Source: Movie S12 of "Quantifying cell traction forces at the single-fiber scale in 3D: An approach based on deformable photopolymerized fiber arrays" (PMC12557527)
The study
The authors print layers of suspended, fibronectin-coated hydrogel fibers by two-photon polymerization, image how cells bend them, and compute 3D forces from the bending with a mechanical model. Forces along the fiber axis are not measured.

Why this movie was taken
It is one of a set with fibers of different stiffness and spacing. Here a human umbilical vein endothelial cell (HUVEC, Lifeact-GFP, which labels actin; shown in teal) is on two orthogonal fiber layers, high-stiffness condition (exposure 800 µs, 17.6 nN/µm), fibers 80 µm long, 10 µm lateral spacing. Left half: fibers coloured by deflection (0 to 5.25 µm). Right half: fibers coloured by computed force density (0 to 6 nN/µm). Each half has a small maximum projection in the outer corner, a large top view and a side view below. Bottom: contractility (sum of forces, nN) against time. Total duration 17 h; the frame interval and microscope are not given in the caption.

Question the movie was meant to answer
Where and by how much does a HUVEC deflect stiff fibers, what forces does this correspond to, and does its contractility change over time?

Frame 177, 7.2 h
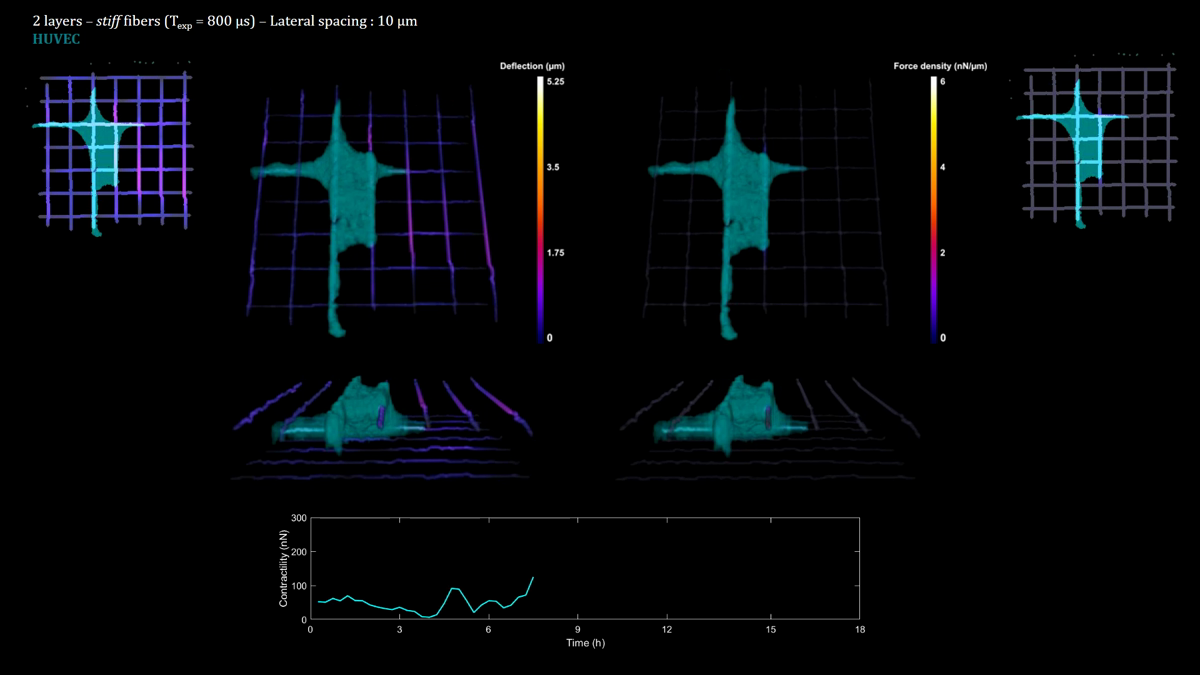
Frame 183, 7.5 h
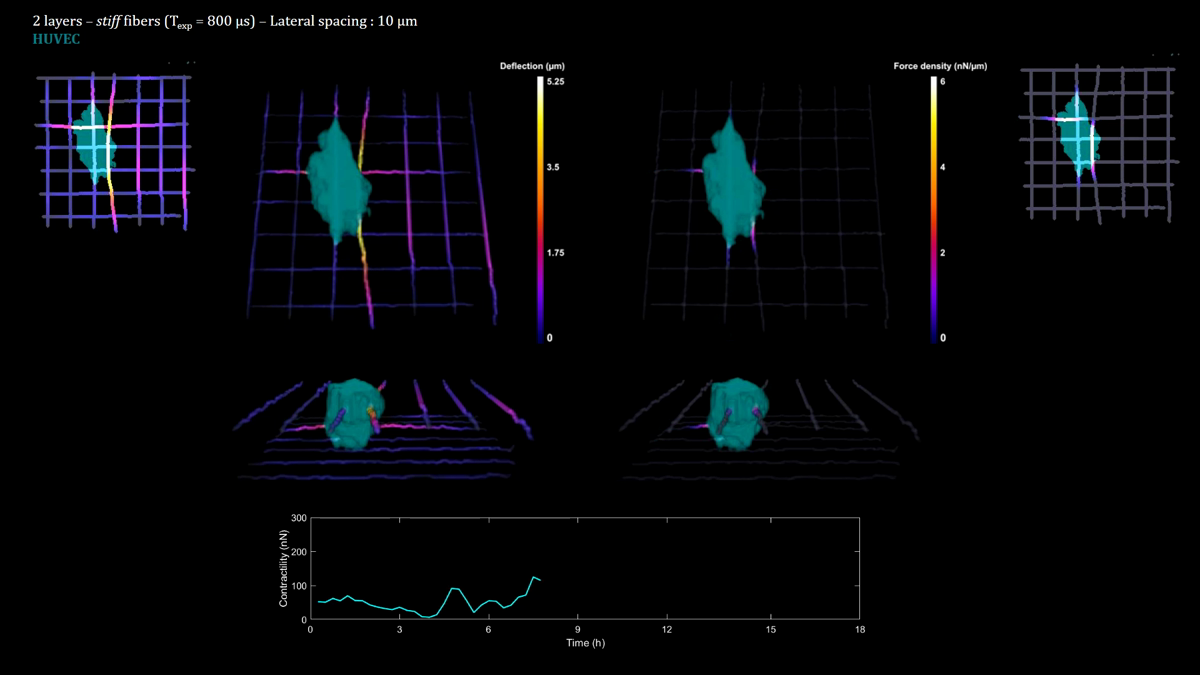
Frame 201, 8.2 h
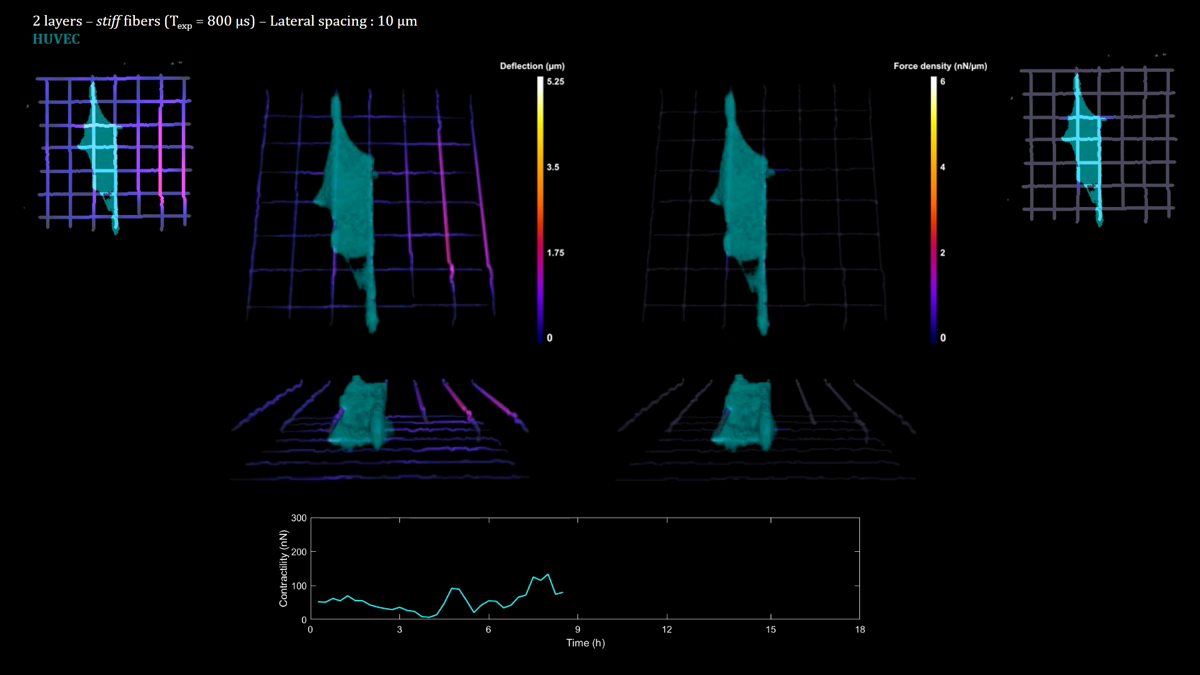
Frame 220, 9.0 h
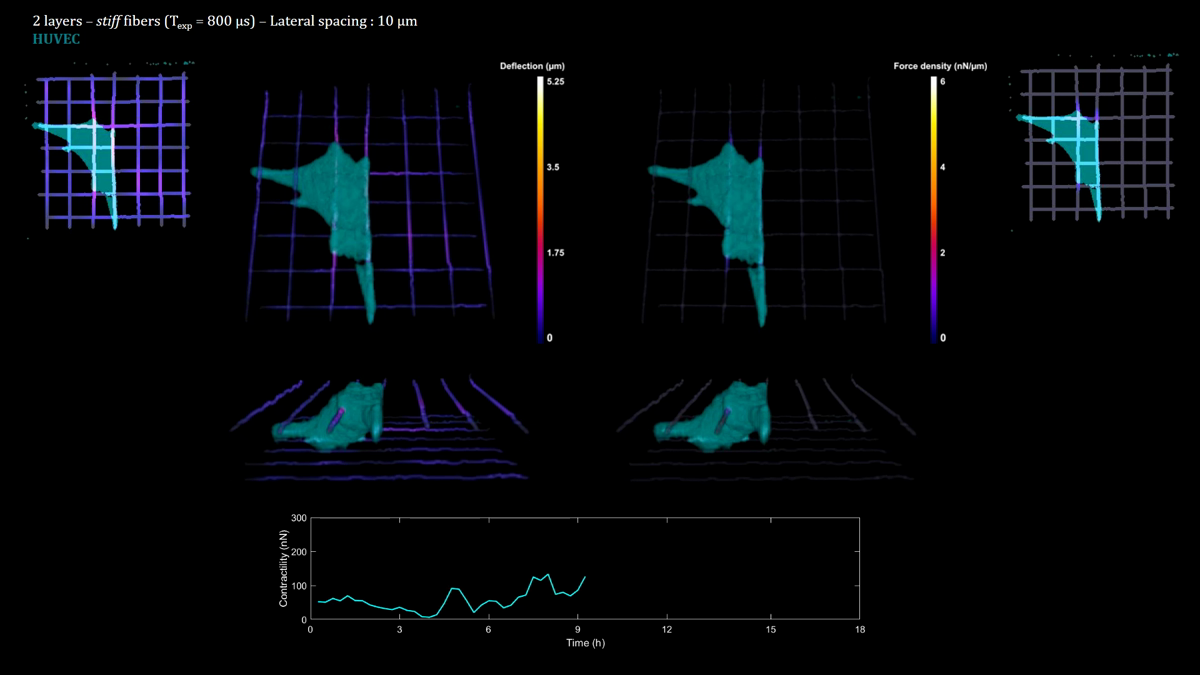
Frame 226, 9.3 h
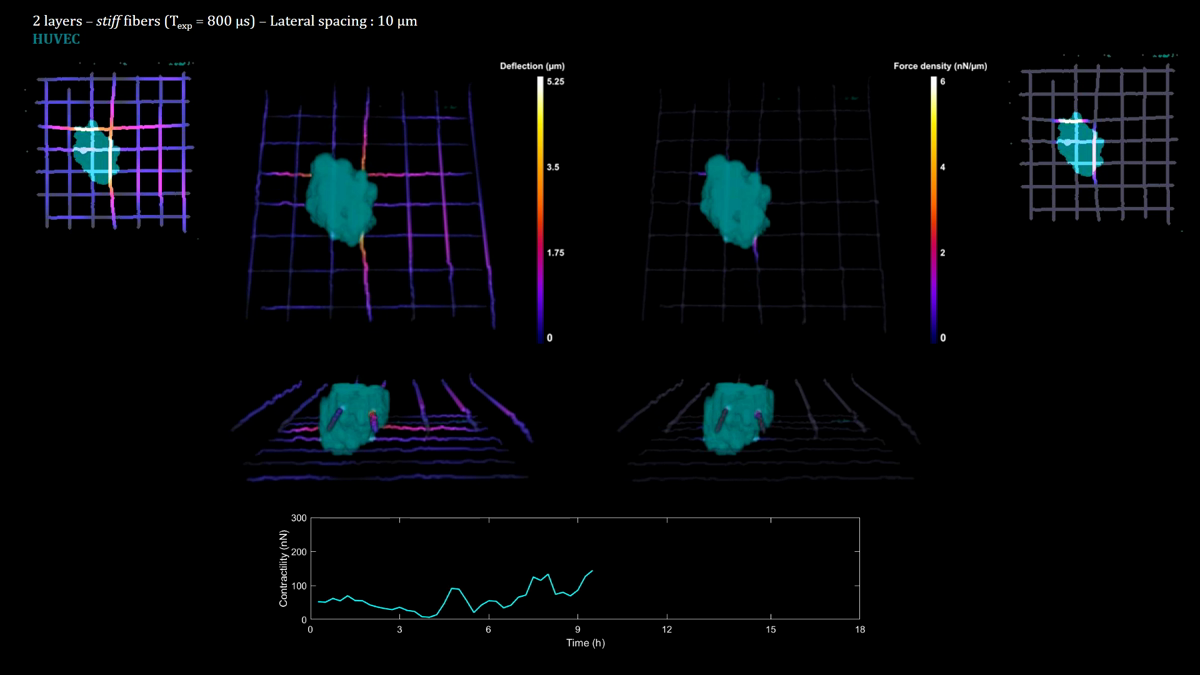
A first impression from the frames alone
One rail is strongly bowed inward while its partner stays nearly straight, so the balancing force appears to be missing from the measurement. Seen: at 7.5 h one rail bows inward by about 4 µm, while the exposed parts of the other held rail read near zero. The asymmetry recurs at 9.3, 9.7 and 16.5-17.0 h, always with the same rail loaded. The upper crossing fiber likewise bends toward the body with no comparable opposing bend in another crossing fiber. Known: a cell has negligible inertia, so its tractions must nearly sum to zero. Inference: the sideways pull on the loaded rail is probably balanced by pull along the crossing fibers, and the pull on the crossing fiber by pull along the rails. Both are axial and unmeasured. The cell would then work as a corner tensioner coupling the layers, and the plotted contractility would omit a large part of its force. The imbalance itself would set a lower bound on the hidden axial force, making the second layer a partial sensor of what the first cannot report.

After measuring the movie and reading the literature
One-sided pull leaves balancing force unmeasured, as authors note
In three strong grips by one blood-vessel cell on stiff fibers, the sideways forces read from fiber bending do not cancel, so some force that bending does not show must balance them, most likely pull along the fibers; the authors already report this effect for a cell on softer fibers.

The hidden force itself cannot be tested in this movie: nothing marks stretch along the fibers. What can be tested is whether the visible bending balances, and in three grips it does not.

A cell has negligible inertia, so its forces on the fibers must sum to nearly zero. I traced every fiber, including the parts under the cell, and fitted each as a tensioned string loaded only where the cell covers it. Early on the cell pulls two neighboring rails toward each other: +42 and -16 nN at 0.75 h, +26 and -45 nN at 4.75 h. In 3 of 3 later grips the pull is one-sided. The left and right rails carry +8 and -62 nN at 7.5 h, -1 and -42 nN at 9.25 h, and +4 and -66 nN at 16.5 h, when the upper crossing fiber carries +86 nN. In the 8 grip steps 52 to 75% of the summed in-plane force is unbalanced. The partner rail is straight under the cell too, so no hidden bend supplies the balance.

The claim must stay with the grips. A ratio of at least 0.5 occurs in 0 of 11 one-layer steps and 10 of 33 two-layer steps, and 8 of those 10 are grip steps. Without the grips the two-layer median, 0.33, is not clearly above the one-layer 0.26 (p = 0.19). Outside the grips a weak opposing crossing fiber is common.

Pull along the fibers is the best explanation for the grips. The body lies on the inner side of both loaded fibers in 8 of 8 grip steps, over fiber on which such pull could act. Unequal stiffness, wall contact and vertical force were not measured directly, though vertical force could not cancel an in-plane imbalance.

Movie S9 repeats the pattern: residual 2 to 4 nN on one layer at 7.25 and 9.25 h, and 81 of 132 nN at 4.75 h across two layers. A rough trace of the fibroblast movie S8 was inconclusive.

Novelty is settled by Supplementary Note 3, which reports the same x-y residual in a soft-fiber HUVEC, the same axial cause, up to 65% of measured contractility, and near zero on one layer. The Discussion proposes systematic residual computation. This movie adds one cell on stiff fibers, and little new biology.

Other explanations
1. Balancing bend hidden under the actin: about 3%. The inset shows fibers through the cell and the partner is straight there in 3 of 3 grips.
2. Segmentation, drift, reference-line or fitting error: about 4% at the grips, but it may well explain the 0.26 floor and the moderate ratios elsewhere. Null SD 0.8 to 2.3 nN. Some uncontacted rails have magenta colours while looking nearly straight, so colour alone is a poor readout.
3. Vertical forces: about 1%; they cannot cancel an x-y residual. z not measured.
4. Unequal rail stiffness: about 3%. Reported 17.6 ± 3.6 nN/µm; the same partner bends by up to 1.9 µm at other times. Not tested directly.
5. Permanent set of the loaded rail: about 1%. It is within 0.7 µm of rest at 10.25 to 11.75 h.
6. Contact with wall or carpet, or fiber on fiber: about 3%. The compact cell is away from the walls in the inset; not tested directly.

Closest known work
PMC12557527 (opened; source, nearest): same observation, cause and use of the residual to estimate axial force. Left as new: only the example (800 µs stiff fibers instead of 600 µs).
PMC9061871 (passages opened): force vectors summed over top and bottom micropost arrays show a large leading-to-trailing imbalance linked to migration speed; posts, not fibers, and no axial blind direction in the passages read.
PMC7374753 (passages opened): nanonet force microscopy assigns force vectors along stress fibers or membrane curvature and fits fixed-fixed beam bending; it constrains direction instead of using a residual, and I saw no force-balance residual in the passages read.
Other hits were judged by title and opening only.

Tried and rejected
End slopes of the fibers: same asymmetry at the grips (0.65 to 0.71 for 7.5, 9.25, 16.5 h) but unstable elsewhere (5.75 h: 0.93 against 0.28 by the fit), so replaced. Generalizing to all two-layer steps: rejected, p = 0.19 without the grips. My totals are below the plotted contractility (188 against 245 nN at 16.5 h) since they omit z and are regularized; rank correlation 0.78. S9 stopped at about 13.75 h on an untracked fiber, after the published peak; it was not measured beyond. S8 tracing missed some outer fibers, null SD 3.5 to 3.9 nN, no layer split, so not used as support. S11 was not traced; S15 has parallel fibers only and was not measured. Force-density colours were not digitized.

